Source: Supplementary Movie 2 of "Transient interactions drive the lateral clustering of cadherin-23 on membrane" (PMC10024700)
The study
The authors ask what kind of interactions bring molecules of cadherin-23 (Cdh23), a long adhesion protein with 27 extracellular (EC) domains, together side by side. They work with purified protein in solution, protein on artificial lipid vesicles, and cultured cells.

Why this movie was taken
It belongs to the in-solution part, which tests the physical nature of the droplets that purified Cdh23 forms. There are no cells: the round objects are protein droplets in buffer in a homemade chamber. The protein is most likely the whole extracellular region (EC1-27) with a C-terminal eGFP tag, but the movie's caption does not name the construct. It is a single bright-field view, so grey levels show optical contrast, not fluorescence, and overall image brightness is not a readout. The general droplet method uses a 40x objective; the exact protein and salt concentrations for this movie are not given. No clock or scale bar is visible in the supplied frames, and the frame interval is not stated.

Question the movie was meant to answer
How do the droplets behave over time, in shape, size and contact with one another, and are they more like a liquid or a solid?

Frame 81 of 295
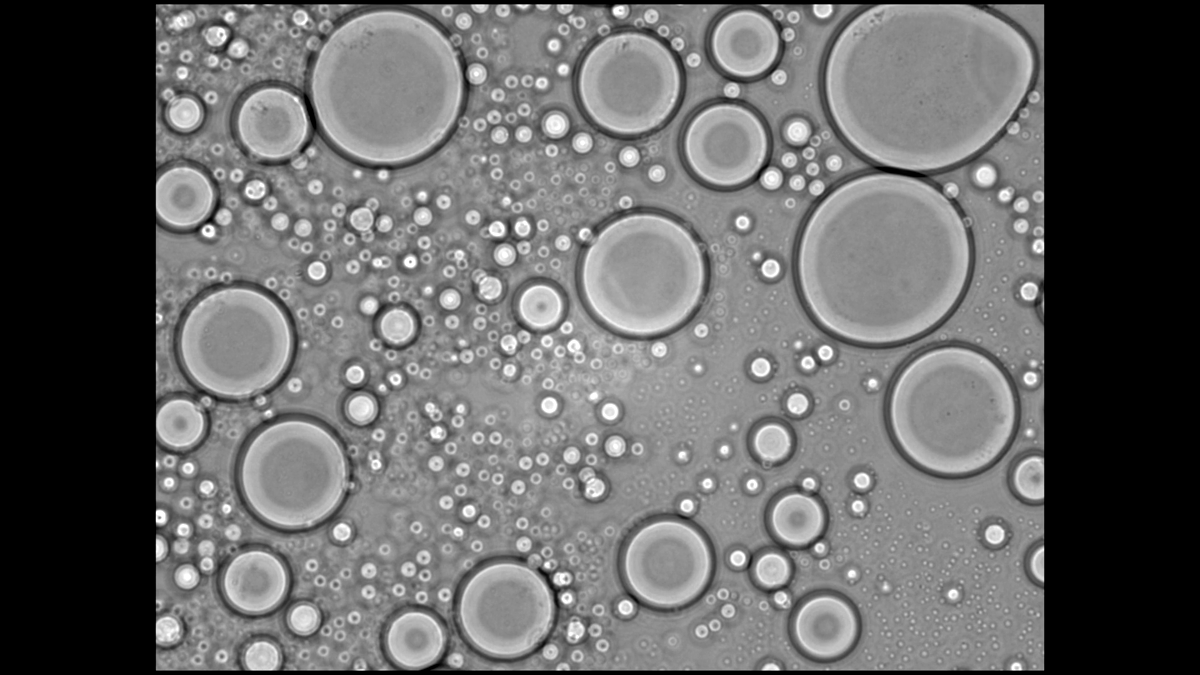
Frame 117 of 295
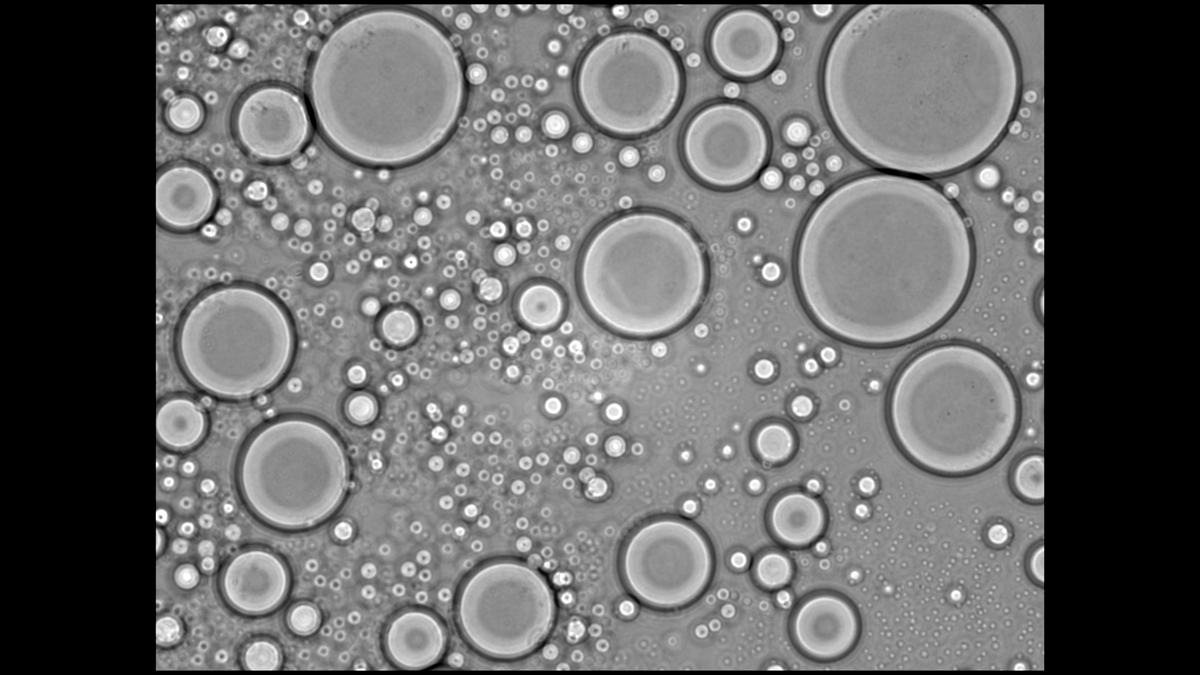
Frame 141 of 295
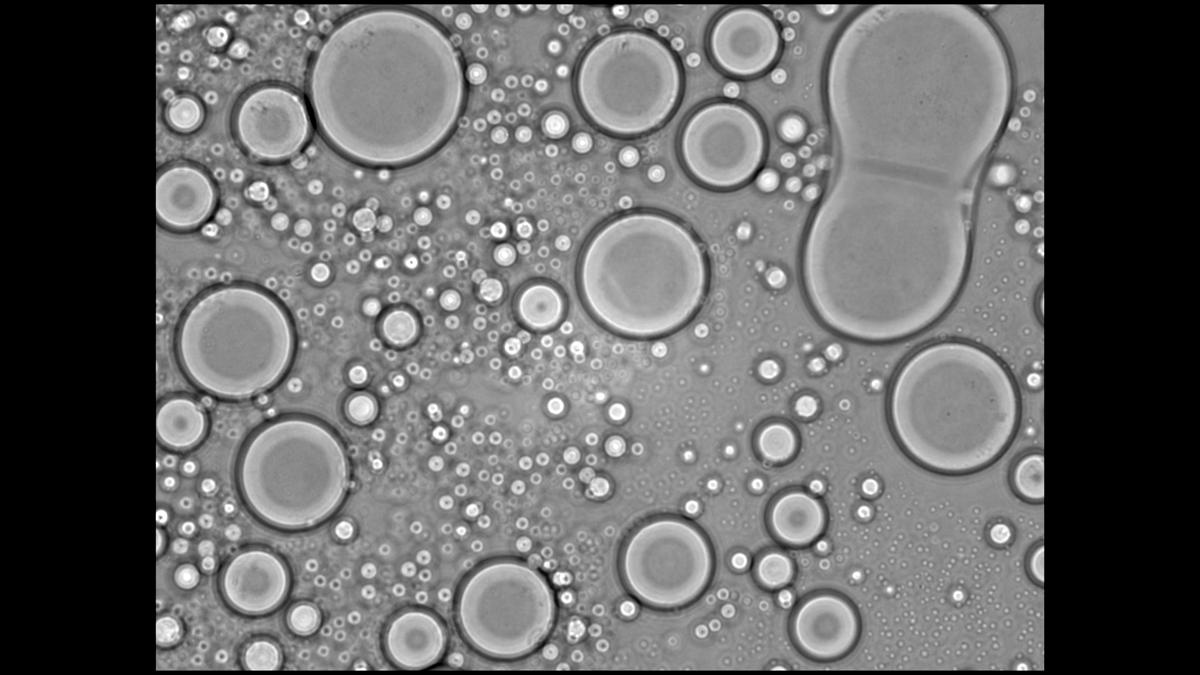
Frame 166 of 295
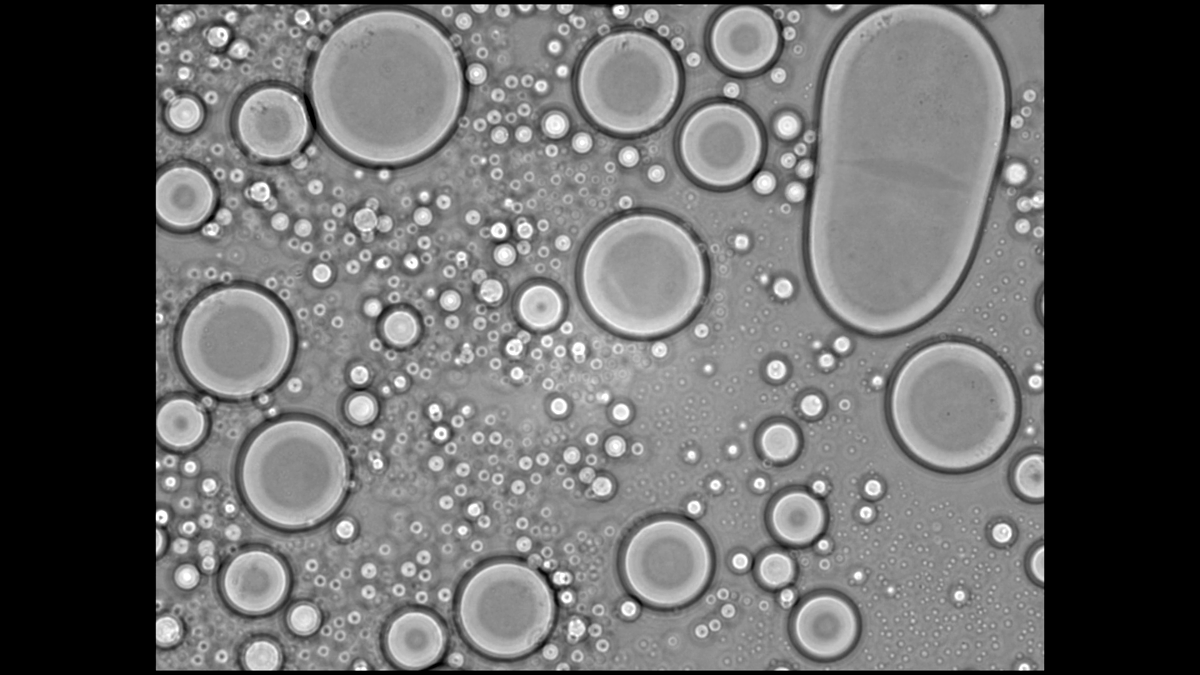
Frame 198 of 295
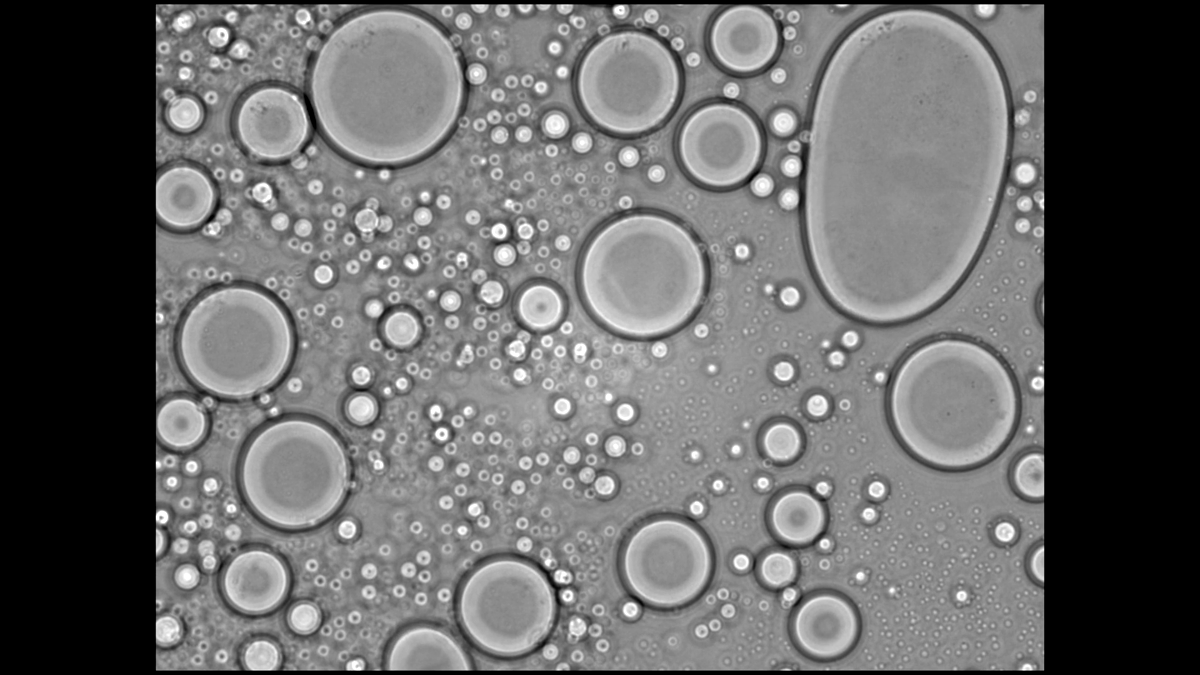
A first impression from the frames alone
Rounding time seems to rise faster than droplet size across three fusions. Seen: the lower-edge merger (about 179-187) looks rounded by 195-198. The upper giant's merger needs roughly 50 frames (65 to about 117). The giant pair is still about 1.3 times as long as wide some 150 frames after fusing, although it is only moderately wider than the previous merged body. Established: for free viscous drops relaxation time grows in proportion to size. Inference: the apparent rise is steeper, as confinement in a thin gap, drag on glass or contact-line pinning could cause; viscoelasticity or ageing is another possibility. The two mergers cut by the field edge also had more unequal partners or hidden parts, which exaggerates the contrast. My earlier summary treated the ordering as ordinary viscous scaling; that may be too simple.

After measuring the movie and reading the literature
Largest flat protein droplet rounds up disproportionately slowly
In one comparison of two droplet fusions in a single movie, a merged cadherin-23 droplet 1.36 times wider took about two to five times as long to round up; the droplets act as flat discs rather than free balls, but the cause was not tested and a third fusion does not fit one simple rule.

What could not be tested comes first: this is one movie with three fusions, one of them fully visible. Gap depth is unknown, nothing repeats elsewhere, and the cause of the slow rounding is untested.

Purified cadherin-23 droplets here merge and slowly become round. The first reader noted that rounding time rises faster than size. In the one comparison between the two large fusions this holds; across all three it does not.

The film cross-fades between about 36 real images, eight frames apart, so the gradual starts are made by the video. Droplet drift is roughly steady, arguing against a large change in frame interval.

The geometry is the firmest result, in two of two measurable fusions. The upper giant and its partner should give a radius of 92.7 pixels as flat discs and 87.6 as spheres; I measure 92.7. The giant pair should give 125.4 or 111.9; I measure 125.6. Its area stays within about half a percent from dumbbell to ellipse. These are pancakes, squeezed by the chamber or flattened by gravity.

For timing, I traced outlines and simulated flow from each drop's own shape. The smaller merger relaxes in about 24-28 frames, the giant pair in 81-165 depending on start frame and law. Pure exponentials give 58-67 against about 135-173. A 1.36-fold larger radius therefore costs roughly two- to fivefold in time; linear scaling predicts 1.36-fold, ideal wall drag 2.5-fold. The smaller merger is cut by the field edge, and its plateau fit is unstable. The third fusion, partly hidden, settles in 15 frames and does not lie on the same power law.

Wall or edge drag in flat drops is the likeliest reason, but several measurements go against it as a full account. No single law fits both mergers with one mobility, the giant pair slows as it rounds, its mode decay looks more like bulk flow, and the smaller merger's first steps fit bulk flow best. One giant stayed slightly oval for 120 frames, which suggests pinning, but it touched a neighbour and three other droplets were round.

The paper reports one average fusion time, 5.0 +/- 1.2 s, and shows this giant pair in Supplementary Fig. 2, still elongated in the last panel. If the stamps mean about one second per source image, the pair's relaxation time is nearer 9-20 s, so the published value probably scores joining, not full rounding. Confined-drop physics is known; free condensates scale linearly. What remains is a new instance and a caution.

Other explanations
1) Ordinary viscous scaling (tau ~ R) plus unequal partners and A's cut outline. For: A's early outline fits Stokes flow best; A is cut at the top and by the right edge; C-A-B is not one steep law. Against: with outlines matched, it needs ~2.4-3.5 times lower mobility in B; pure exponentials still give 2-3. ~15%.
2) Contact-line friction or pinning. For: lower giant stays at length/width 1.05-1.06 in frames 9-129; apparent plateau in A (0.036). Against: that giant touches its neighbour; three other measured droplets (TL, mid, L) are round to 1.003-1.017; B's fitted plateau shrinks 0.09 -> 0.03 with later start; at similar curvature drive A moves faster than B (arithmetic). ~20% as main cause (inside the wall-or-edge figure).
3) Ageing or viscoelasticity. For: B is later than A and decelerates. Against: C fuses after B and settles in ~15 frames, but C is small, so mild ageing is not excluded. ~10%.
4) Gravity-flattened puddles instead of a two-wall gap: same area conservation; depth not given; cannot be separated.
5) Neighbours in contact with A and B: may contribute; untested.
6) Playback: cross-fading blurs onsets by up to 8 frames, not enough for a 50-100-frame difference; drift argues against a changed interval.

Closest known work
NEAREST OPENED: PMC10673007 (opened by keyword), review of confined-drop coalescence: wall drag, pinning and Hele-Shaw confinement alter kinetics. Same principle; differs in treating bridge growth in ordinary liquids. What is left as new: only an instance, late rounding of flat cadherin-23 droplets, in one A-B comparison.
PMC9317764 (opened by keyword): disc drops between plates with a dark bright-field ring; cites the Yokota-Okumura crossover (original not found or opened). Same look; no condensates, no rounding time.
PMC8514506 (opened by keyword): tweezers fusion of condensates, R 0.8-8 um, fusion time proportional to R. Differs: smaller, free droplets, linear.
PMC4999877 (not opened; title and abstract opening): drag crossover of drops in a Hele-Shaw cell.
PMC10044877 (not opened; title and abstract opening): DNA droplet fusion; confinement not checked.
Seven searches (26, 27, 31, 32, 33, 38, 39), open-access titles and abstracts only, surfaced no condensate paper on steeper-than-linear rounding of flat droplets; this is not proof of absence.

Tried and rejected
A power law from three events: rejected (C->A ~0.5, A->B ~2.3-5). Choosing among Stokes, line-friction and Hele-Shaw flow by outline misfit: too similar overall (B 0.6-2.9 px; A 0.5-2.0 px), though A's first step favours Stokes. Simulated time was capped at 1.6 tau, so A after frame 113 is unusable there. A first run crashed on B and was rerun with a smoothed outline and fewer points. Early ellipse fits to B lost outline and were replaced by path tracing. A's plateau fit is unstable (22+/-6 from 73, 61+/-52 from 81). Movie 1 not usable. Key-frame differencing found no other large fusion. Not run: a test of the bias from A's missing arc by masking B the same way.
Changed from the first version: 'at least three to four times' is now 'two to five', probabilities are lower.

